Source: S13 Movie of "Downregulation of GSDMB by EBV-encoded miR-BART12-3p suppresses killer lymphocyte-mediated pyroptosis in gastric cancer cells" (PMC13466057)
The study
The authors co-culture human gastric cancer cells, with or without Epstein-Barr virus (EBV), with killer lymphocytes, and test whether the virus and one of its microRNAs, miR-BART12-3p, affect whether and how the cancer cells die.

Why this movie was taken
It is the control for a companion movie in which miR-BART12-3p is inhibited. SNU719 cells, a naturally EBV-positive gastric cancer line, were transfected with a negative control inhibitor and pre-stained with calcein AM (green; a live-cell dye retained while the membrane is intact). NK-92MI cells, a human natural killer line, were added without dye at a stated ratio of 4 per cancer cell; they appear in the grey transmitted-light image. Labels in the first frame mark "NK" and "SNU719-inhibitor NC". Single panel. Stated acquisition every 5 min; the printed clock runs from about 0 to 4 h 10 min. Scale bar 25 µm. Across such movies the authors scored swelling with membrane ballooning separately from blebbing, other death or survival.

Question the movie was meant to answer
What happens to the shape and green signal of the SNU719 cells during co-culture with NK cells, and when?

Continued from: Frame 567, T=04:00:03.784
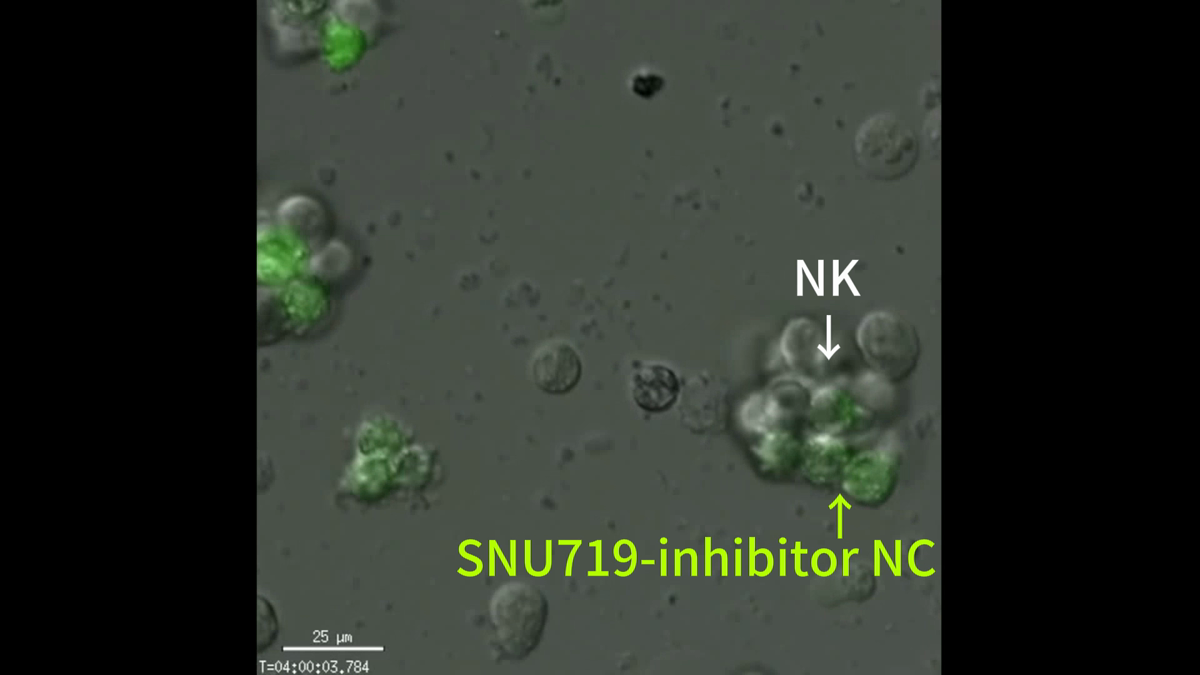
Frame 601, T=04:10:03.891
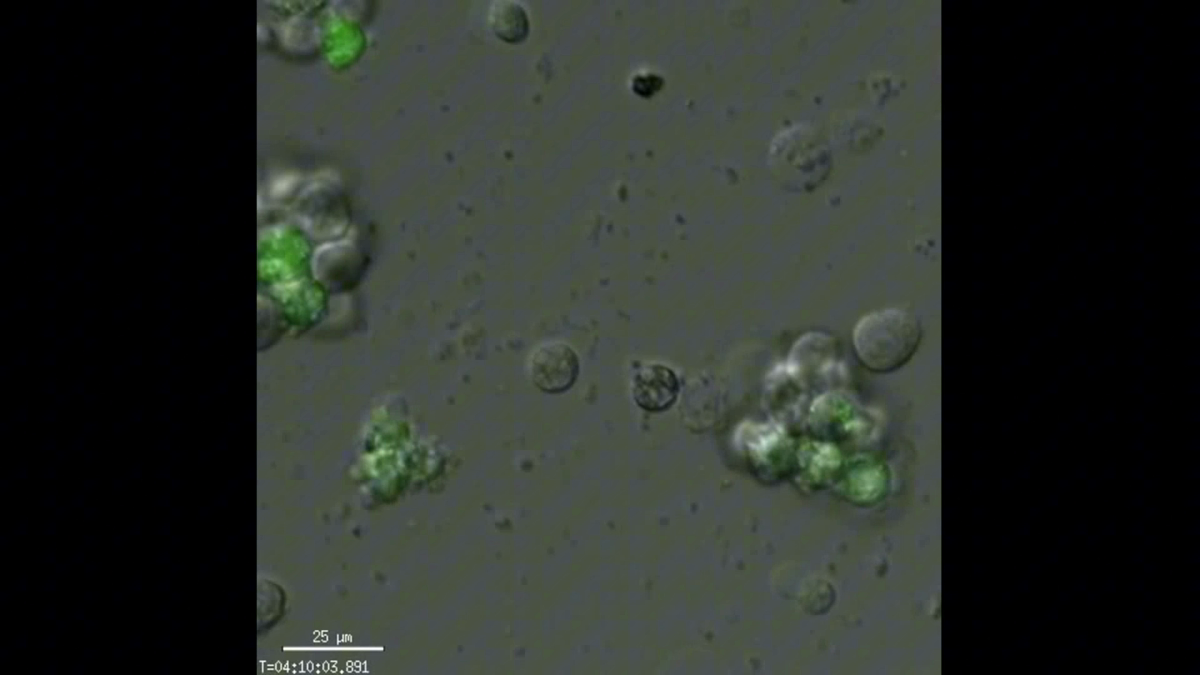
The SNU719 cells reach the end of the recording under continuing NK-92MI contact, with altered surfaces and dye distribution but no clear ballooning lysis. In the right-hand cluster, the upper cell keeps its calcein in a ragged patch beside a grey round body at 4:05 and 4:10. That stability makes a momentary overlap less likely and partial dye loss or shrinkage more plausible, though a firmly attached NK cell could still hide it. Its left and lower neighbours remain grainy but labelled. The right cell stays round and dye-filled, though dimmer than at the start; a faint halo around it could be a thin membrane bulge or out-of-focus material.

The lower-left cluster breaks into smaller knobs and rounded protrusions by 4:05, strengthening the case for blebbing, with no attacker attached. NK cells crowd the left-hand pair again; its shrunken right cell and its larger, brighter partner both retain dye, so two adjoining cells have responded very differently.

Over four hours, this control therefore favours survival or slow, bleb-like injury with shrinkage over rapid lytic death, although apoptosis itself is not measured and later death remains possible.

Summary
NK-92MI cells search, adhere and may deliver lytic granules; calcein reports whether the SNU719 membrane stays sealed. At time zero the cancer cells are mostly smooth and dye-filled. Two NK cells reach the right-hand cluster by 25–30 min and remain engaged at 1 h without lysing a target. From about 1:45, unlabelled cells, probably NK, crowd the right-hand cluster and left-hand pair, then repeatedly detach and return. The cancer cells meanwhile become dimmer, grainier and often knobbly. The lower-left cluster roughens from about 1:15, just after a brief touch by an unlabelled cell at 1:10, and by 4:05–4:10 has broken into small rounded protrusions, probably blebs. At the left-hand pair, the contacted cell gains bumps from about 2:10 and shrinks from about 14 to 11 µm by 4:00. In the right-hand cluster, the upper cell's calcein is confined to a patch from 3:40, through partial dye loss, shrinkage or an overlying NK cell. No target clearly balloons or abruptly loses all its calcein by 4:10. With miR-BART12-3p presumably active, injury here looks slow and bleb-like, although some cells remain intact.

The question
Largely answered for shape and dye, not for death. SNU719 cells change from smooth and evenly labelled (0:00) to grainy and rough (clearest at 2:15), then lobed, bleb-like or shrunken (3:25–4:10). Calcein fades gradually and unevenly: by 4:05 the uppermost bright cell and the left cell of the left-hand pair keep just over half of their displayed signal, most others about a third or less. Bleaching alone should dim all alike, so leakage probably contributes, although focus, overlap and display scaling also matter; a still-round cell at the right also fades to about a third, so dimming alone does not mark death. The strongest abrupt change is in the upper right-cluster cell, at 3:35–3:40. One right-cluster cell broadens to about 17–18 µm at 2:20 but is back to 14–15 µm by 2:40, so sustained swelling is not evident. In the companion movie with miR-BART12-3p inhibited, by contrast, the labelled targets put out round, dye-filled balloons by 2:50 and lose nearly all calcein by 3:05. One movie each cannot prove the inhibitor's effect. Overlapping NK cells obscure outlines, no death marker is present, and recording stops at 4:10, so blebbing death and survival with damage cannot be fully separated.

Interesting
1. The lower-left cluster blebs without sustained NK contact, starting just after one brief touch. The touch, detachment, transfection or light stress, or soluble factors could explain it. Touch is not required: in the companion movie cells roughen within 10 min, before visible NK contact, and some epithelial cancer lines protrude and bleb dynamically on their own (PMC8323222). I am confident in the surface change, not its cause. Imaging SNU719 cells alone, with caspase and membrane-integrity reporters, would test this.

2. Unlabelled cells, probably NK, converge on two targets from opposite directions while only briefly touching the lower-left cluster. Cytotoxic T cells recruit one another to engaged targets through CCL3 and CCL4 (PMC7669268); NK cells might do likewise, or collide and adhere by chance. I am moderately confident in the gathering, less in signalling. Tracking labelled NK cells with chemokine receptors or adhesion blocked would distinguish these.

3. A few unlabelled-looking cells carry faint signal. The clearest, near the field centre at 1:00, can be followed from about 0:15 and is tinted before it visibly touches any target, so dye taken at these contacts is unlikely for that cell. Weakly stained SNU719 cells, released dye or autofluorescence fit better. Confidence is moderate. NK-specific labelling, confocal imaging and a separate target-membrane dye would test transfer.

